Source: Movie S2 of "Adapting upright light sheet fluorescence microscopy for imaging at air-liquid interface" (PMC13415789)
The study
The authors build a device that holds a pocket of air inside the medium bath of an upright light sheet microscope, so that living samples needing an air-liquid interface can be filmed. They try it on mouse salivary glands, human epidermal cultures and adult fly brains.

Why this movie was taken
It is the two-colour salivary gland example. A submandibular gland from an E13 wild-type (CD-1) mouse embryo, given lentivirus in the amniotic cavity at E10, is held between two gas-permeable films at 37°C and 5% CO2. Magenta is Keratin14-mStayGold (intermediate filaments); cyan is NLS-mScarlet-I3 (nuclei); overlap can look white. The label is in the branching epithelium. Single panel: a 3D volume rendering in a bounding box, 125 volumes about 62 s apart, clock in h:mm:ss from 0:00:02 to 2:08:30. Scale bar 20 µm.

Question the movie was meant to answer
How do labelled epithelial cells behave over time in the branching gland, and how are keratin and the nucleus arranged within them?

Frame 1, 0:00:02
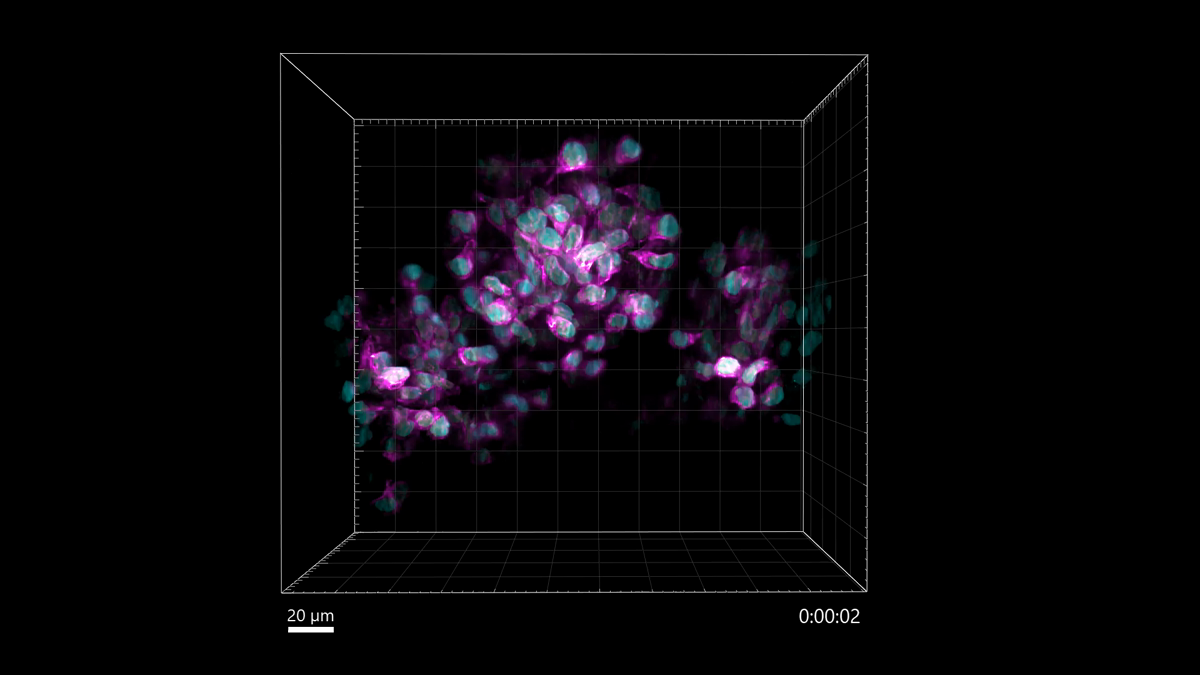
The system is the branching epithelium of an embryonic submandibular gland, in which rounded end buds on stalks sit in mesenchyme. In earlier work on these glands, outer bud cells grip the basement membrane through integrins while inner cells are held by cadherins. Both layers move and divide as the bud expands and clefts. Keratin 14, normally paired with keratin 5, builds filaments that anchor to desmosomes and hemidesmosomes and support the cell and nucleus mechanically. Virus given at E10, before the gland forms, reached surface epithelium whose descendants built it. The movie asks how these cells move, change shape and perhaps divide, and how the keratin network follows the nucleus.

At the start, labelled cells form one rounded group about 100 µm across and two flanking groups, probably neighbouring buds or lobules; the dark spaces between them could hold mesenchyme or unlabelled epithelium. Most nuclei are intact ovals roughly 10 µm long, so those cells appear to be in interphase. Keratin wraps them closely as a cage, often gathering on one side into a tapered extension, which suggests polarised or elongated cells. Brightness varies greatly from cell to cell, probably reflecting uneven viral expression rather than cell identity. Movement cannot be judged yet.

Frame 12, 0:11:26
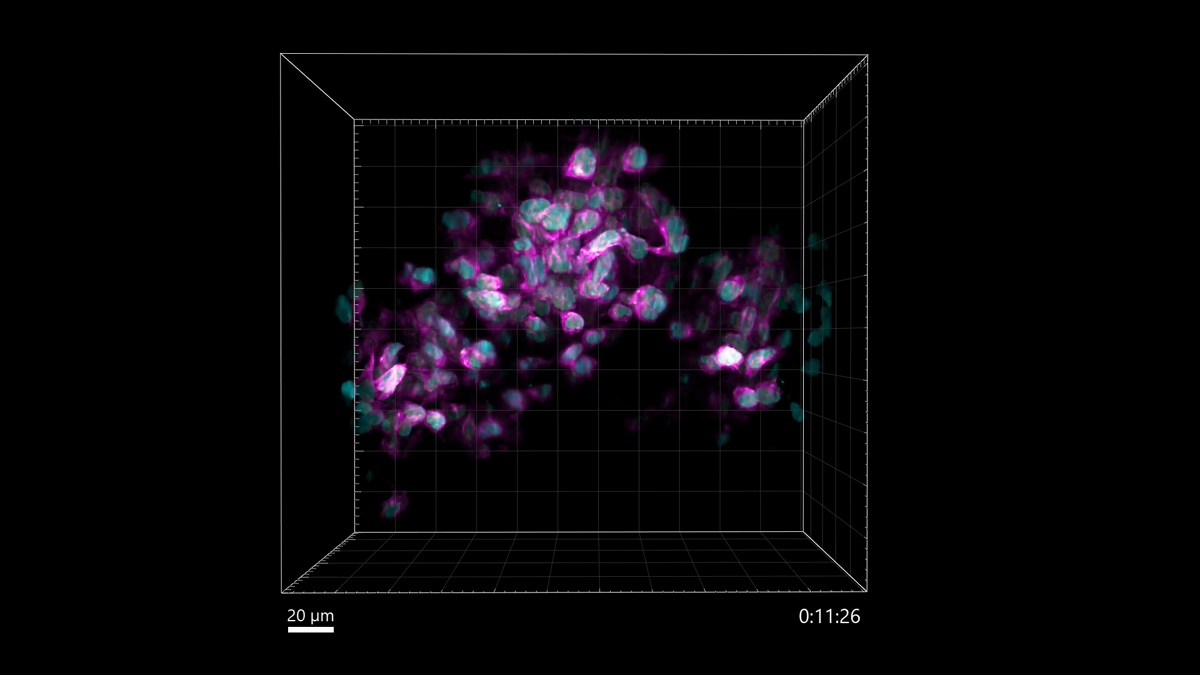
Individual epithelial cells are changing places and shape quickly while the bud as a whole keeps its outline, so the tissue is behaving as a fluid cell collective. In the bud's interior, the brightest nucleus lengthens and bends, and its neighbour passes through a teardrop shape as it shifts toward the bud edge by about a nuclear length. Those deformations suggest cells squeezing past one another. Keratin remodels with them: the uppermost cell draws in its tapered keratin tail and becomes rounder, and a bright cell in one flanking bud swings from crosswise to oblique. The cage therefore appears to travel with the nucleus instead of fixing the cell's shape.

Near the outer edge, keratin-rich cells come to curve around a large, dim round space. A weakly labelled cell rounding for mitosis, with its nuclear reporter dispersed, could explain this, but so could an unlabelled neighbour. I see no separating chromosomes, and no new cleft has formed.

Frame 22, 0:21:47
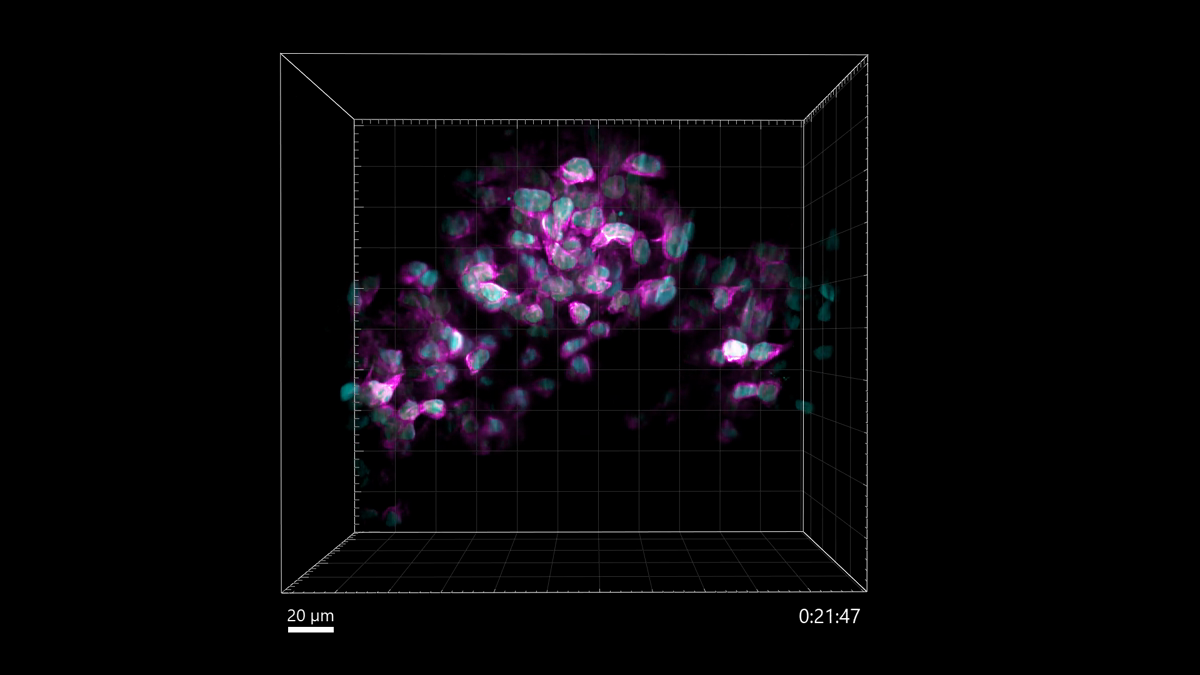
The bud's epithelium keeps flowing internally, and cells are now exchanging neighbours more clearly. Two large nuclei that lay side by side in the upper interior part over about ten minutes: one stays toward the bud's outer side and broadens, while the other turns, narrows and moves inward, with bright keratin streaks along its flank and inner end. Those streaks may be filaments bundled or stretched as the cell squeezes through, perhaps still tethered to neighbours by desmosomes. The cage thus deforms with the nucleus, while the already bent bright nucleus stays bent, so some cells hold a strained shape for many minutes.

At the bud margin, a rounded cell near the top flattens along the edge, and another on the lower flank becomes oblique and elongated. Crowding or spreading on the basement membrane could do this.

The dim round space has narrowed. At its outer rim, a weakly labelled nucleus that had lengthened along the edge resolves by 0:13–0:16 into two bodies about 14 µm apart. Division is possible, but I never saw its reporter spread through a rounded cell, so two overlapping cells sliding apart is equally likely. No new cleft has formed.

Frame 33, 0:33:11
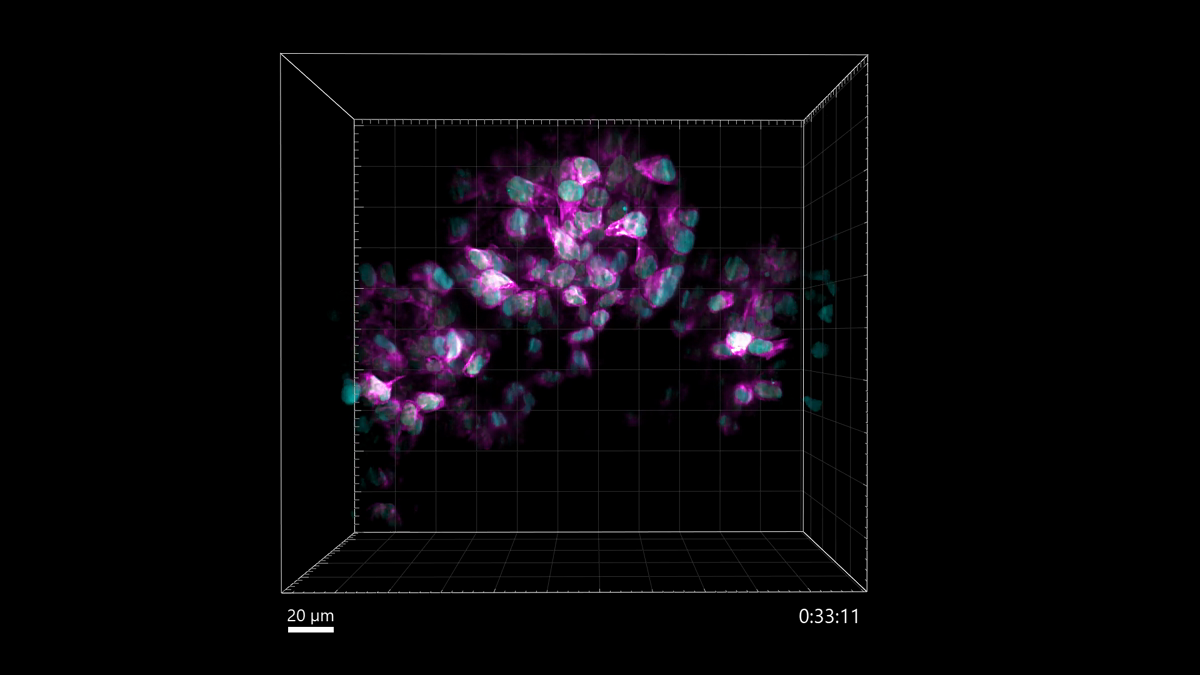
Several bud cells now show the same front-to-back arrangement: the nucleus sits at the outer end and keratin gathers into a tapered tail pointing inward or along the edge. The upper interior cell that had narrowed and moved inward reverses. Its nucleus rounds up and shifts several micrometres outward, while its loose keratin streaks draw into a thick stalk behind it, so the earlier inward move was only a temporary excursion.

The long-bent bright nucleus also becomes compact at its outer end, leaving a keratin wedge behind. Its strain was therefore reversible, though turning in depth could exaggerate the shape change. A curved keratin strand below it extends and thins to a thread but stays continuous down to a lower cell's nucleus, so it may be that cell's process.

In other migrating cell groups, rear keratin carries tension from cadherin contacts. These tails could do likewise, or could simply be trailing cytoplasm. At one bud flank, two overlapping cells separate into distinct, pointed shapes. I see no clear division or new cleft.

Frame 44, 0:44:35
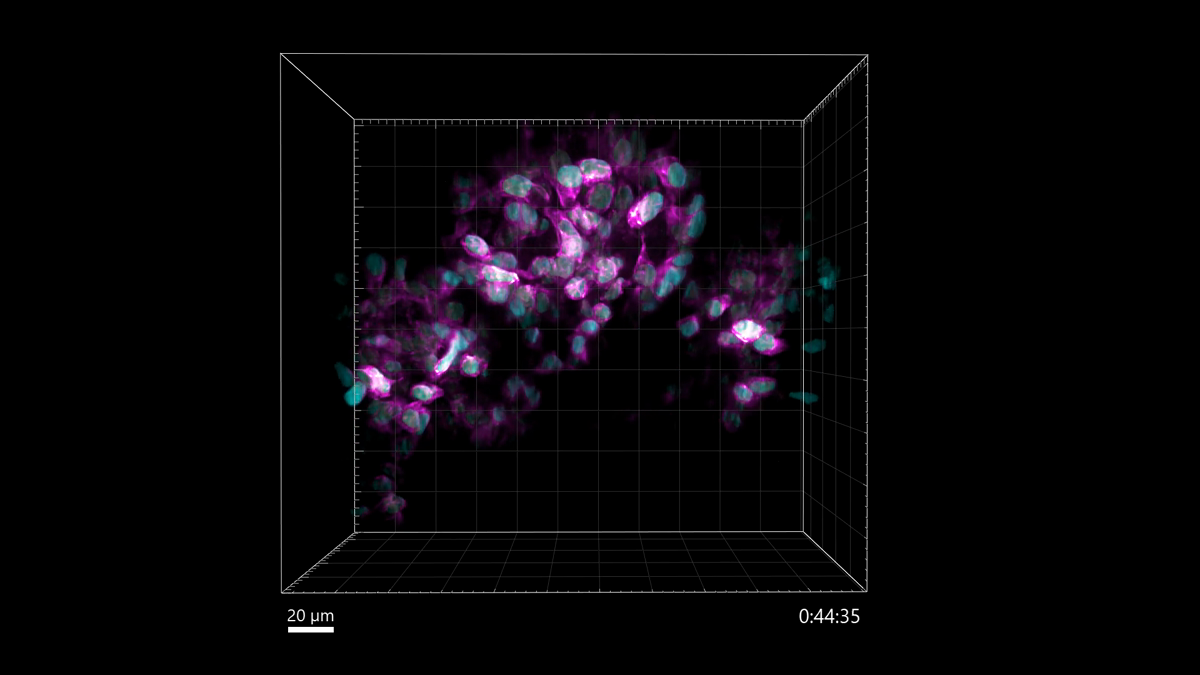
Bud cells are now drawing in the keratin tails they had built, so the front-to-back shape is a passing phase in a cycle of extension and contraction. The bright upper interior cell shows this best: its long inward tail broadens into a wedge, shortens, and within about ten minutes becomes an oval whose keratin is packed at the inner end. Retraction probably follows actomyosin contraction and loosened contacts, with the filaments gathered up behind the nucleus.

The strand beneath it lengthens into a thread that widens around a lower cell's nucleus, so it is probably that cell's process, perhaps still attached to the bright cell.

The stalked cell continues outward by about 5–6 µm, of which roughly 2 µm is a shift of the whole bud, and reaches its former neighbour's side. Nuclei along one margin elongate parallel to the edge. In a flanking bud, one bright nucleus stretches into a rod about 19 µm long and 4 µm wide, its upper end lying against a separate, dimmer nucleus, so this cell is being drawn out between its neighbours. A nearby cell rounds, but its nuclear label remains intact, so rounding alone does not establish mitosis.

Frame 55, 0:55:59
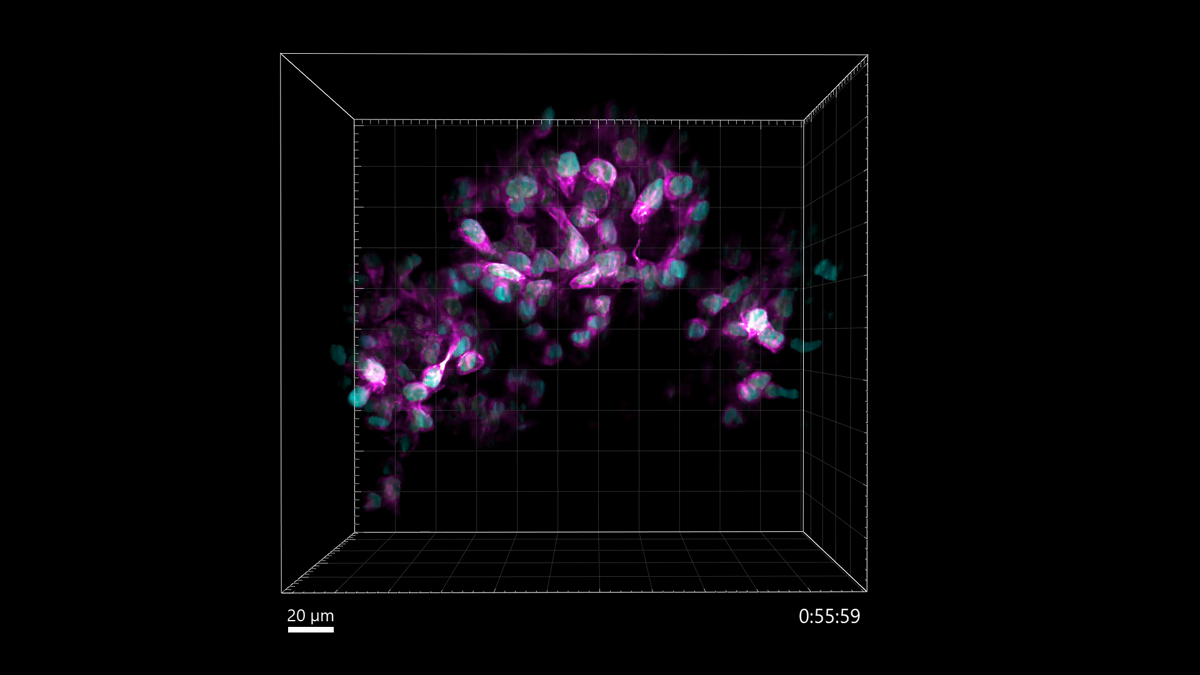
A keratin-filled link between two bud cells now appears to lose tension. The thread from the lower cell toward the bright upper interior cell stays nearly straight until about 0:50, then kinks, and ends as a short, wavy strand with its tip free of visible keratin contact. Release of an adhesion at that tip would explain the recoil, though buckling as the cells approach is possible.

Elsewhere, cells re-extend. The central interior cell's nucleus becomes a teardrop as its keratin draws into a longer, fibrous tail, while the upper stalked cell and one on the margin shift outward, both with keratin trailing inward. A round cell low in the bud flattens into a wedge within ten minutes.

In the flanking bud, the rod-shaped nucleus leaves the dimmer nucleus it lay against. By 0:48 the two are distinct, and by 0:50 the bright one has shortened to an oval about 13 µm long, while a thin, keratin-rich neck remains between it and its former neighbour. These are two cells drawing apart: the bright nucleus has apparently advanced through a tight gap, with keratin trailing behind it as a tail. Both nuclear labels stay intact, so this is not a division.

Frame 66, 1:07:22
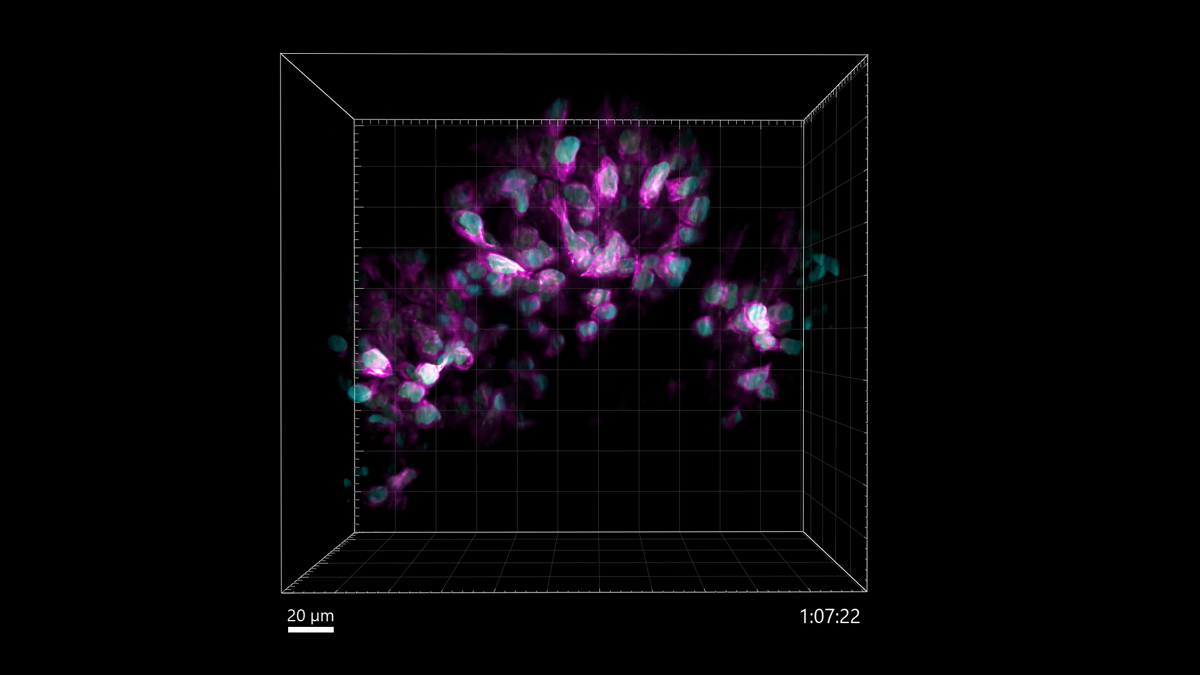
A bud cell appears to enter mitosis, the first convincing sign of division here. Near the upper margin, a sharply bounded nucleus at 0:55:59 becomes a larger, dim dome by 0:58–0:59, with nuclear reporter spread through it. Nuclear-envelope breakdown explains this best, because an NLS protein not tightly held on DNA then floods the cytoplasm. Its keratin reorganises at once: bright spots appear as the cage is lost, fuse into a band across the dome at 1:02–1:03, and become a compact, hollow-looking mass by 1:07. The band is keratin; the nuclear reporter shows no matching plate, so chromosomes remain unseen. In other mitotic cells, the intermediate filament vimentin either surrounds the spindle as a cage or disassembles, depending on cell type (PMC6744490), and keratin may be gathering round the spindle here.

Nearby, the stalked cell and the bright interior cell advance outward by about 7 µm, some 4–5 µm more than the bud itself, while the round cell between them becomes a spindle caged in keratin. The wavy strand shrinks almost away, supporting release and retraction.

In the flanking bud, the dimmer upper nucleus extends a tongue into the keratin-rich neck at about 1:00. Its upper part shrinks as a nuclear body grows in the neck, so this nucleus is apparently sliding along the path left by its bright neighbour.

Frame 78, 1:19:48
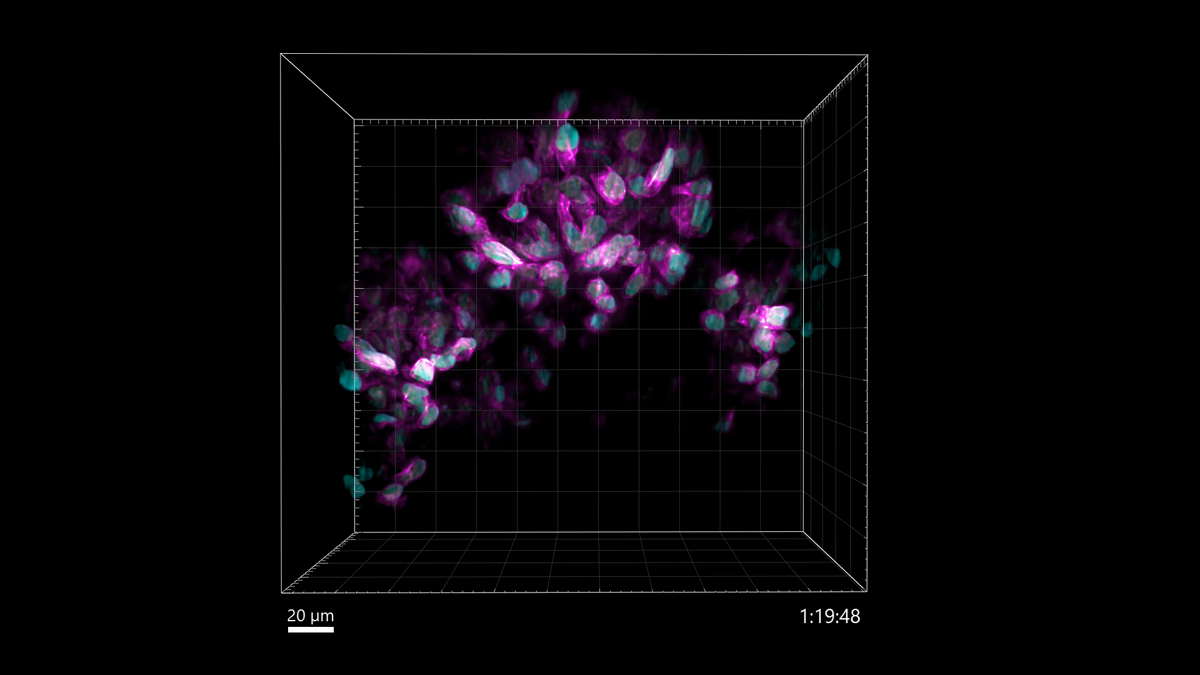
The candidate mitotic cell near the upper margin is probably dividing in two. Its compact keratin mass persists until about 1:14, then fades into a diffuse pool by 1:17. The dome pinches into two adjoining lobes by 1:18–1:20, with both markers still spread through them. Cytokinesis before full nuclear re-import would fit, roughly 20 minutes after apparent envelope breakdown, although daughter nuclei are not yet distinct. Keratin therefore seems to gather, dissolve and be shared out before the cell splits. The nucleus beneath it draws inward and rounds, cupped by keratin with a strand trailing back outward.

Bud cells move both ways: the stalked and bright interior cells advance about 5 µm outward, roughly half of it shared with the whole bud, and the latter stretches into a spindle, while the cell between them shifts inward and rounds. Deeper, the long outward tail forks, then shortens and thickens as the nucleus extends into it. The broad wedge beside it elongates crosswise.

In the flanking bud, the upper nuclear body has disappeared from its old place and an intact nucleus now fills the former neck against the bright cell, as expected if it has finished sliding through. I see no new cleft.

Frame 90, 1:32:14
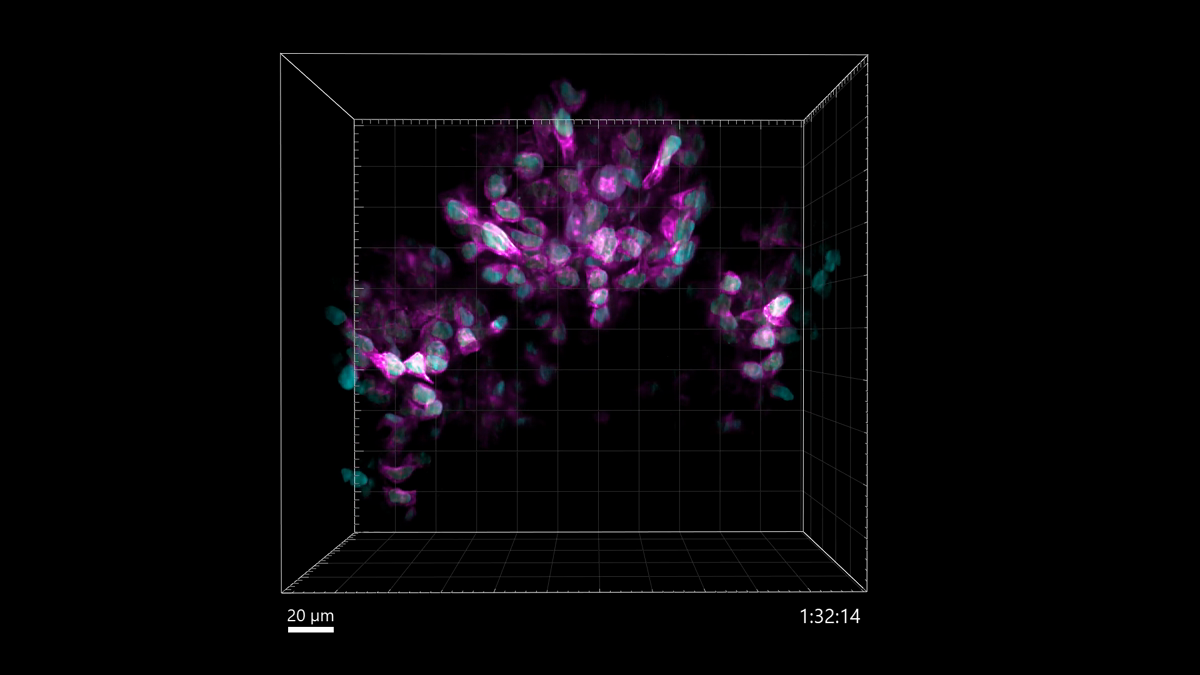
The bud epithelium is dividing: the mitotic cell near the upper margin has produced two daughters. Its lobes separate by about 1:21, and by 1:26 the nuclear reporter concentrates in two compact bodies, as expected when rebuilt envelopes resume import. Keratin reappears first where the daughters face each other, at 1:21–1:24, then spreads round the nuclei. By 1:32 these lie roughly 17 µm apart, each edged with keratin, so both daughters have regained a cage.

The upper cell that had drawn inward and rounded now appears to enter mitosis too. By about 1:23–1:24 it becomes a sphere with dispersed nuclear reporter, while keratin shifts from its surrounding cage to central spots, then a compact mass about 8 µm across. The mass is overwhelmingly keratin, so it repeats the first cell's sequence and does not mark chromosomes directly. Collapse of the perinuclear cage into aggregates, or filaments held round the spindle, could produce it. The deeper tailed cell shows similar dispersal and spots from about 1:28–1:30, after losing its tail, making it a probable third.

Meanwhile the stalked and bright interior cells move outward 6–9 µm, several micrometres more than the bud, the latter trailing a long keratin tail, so migration continues beside division.

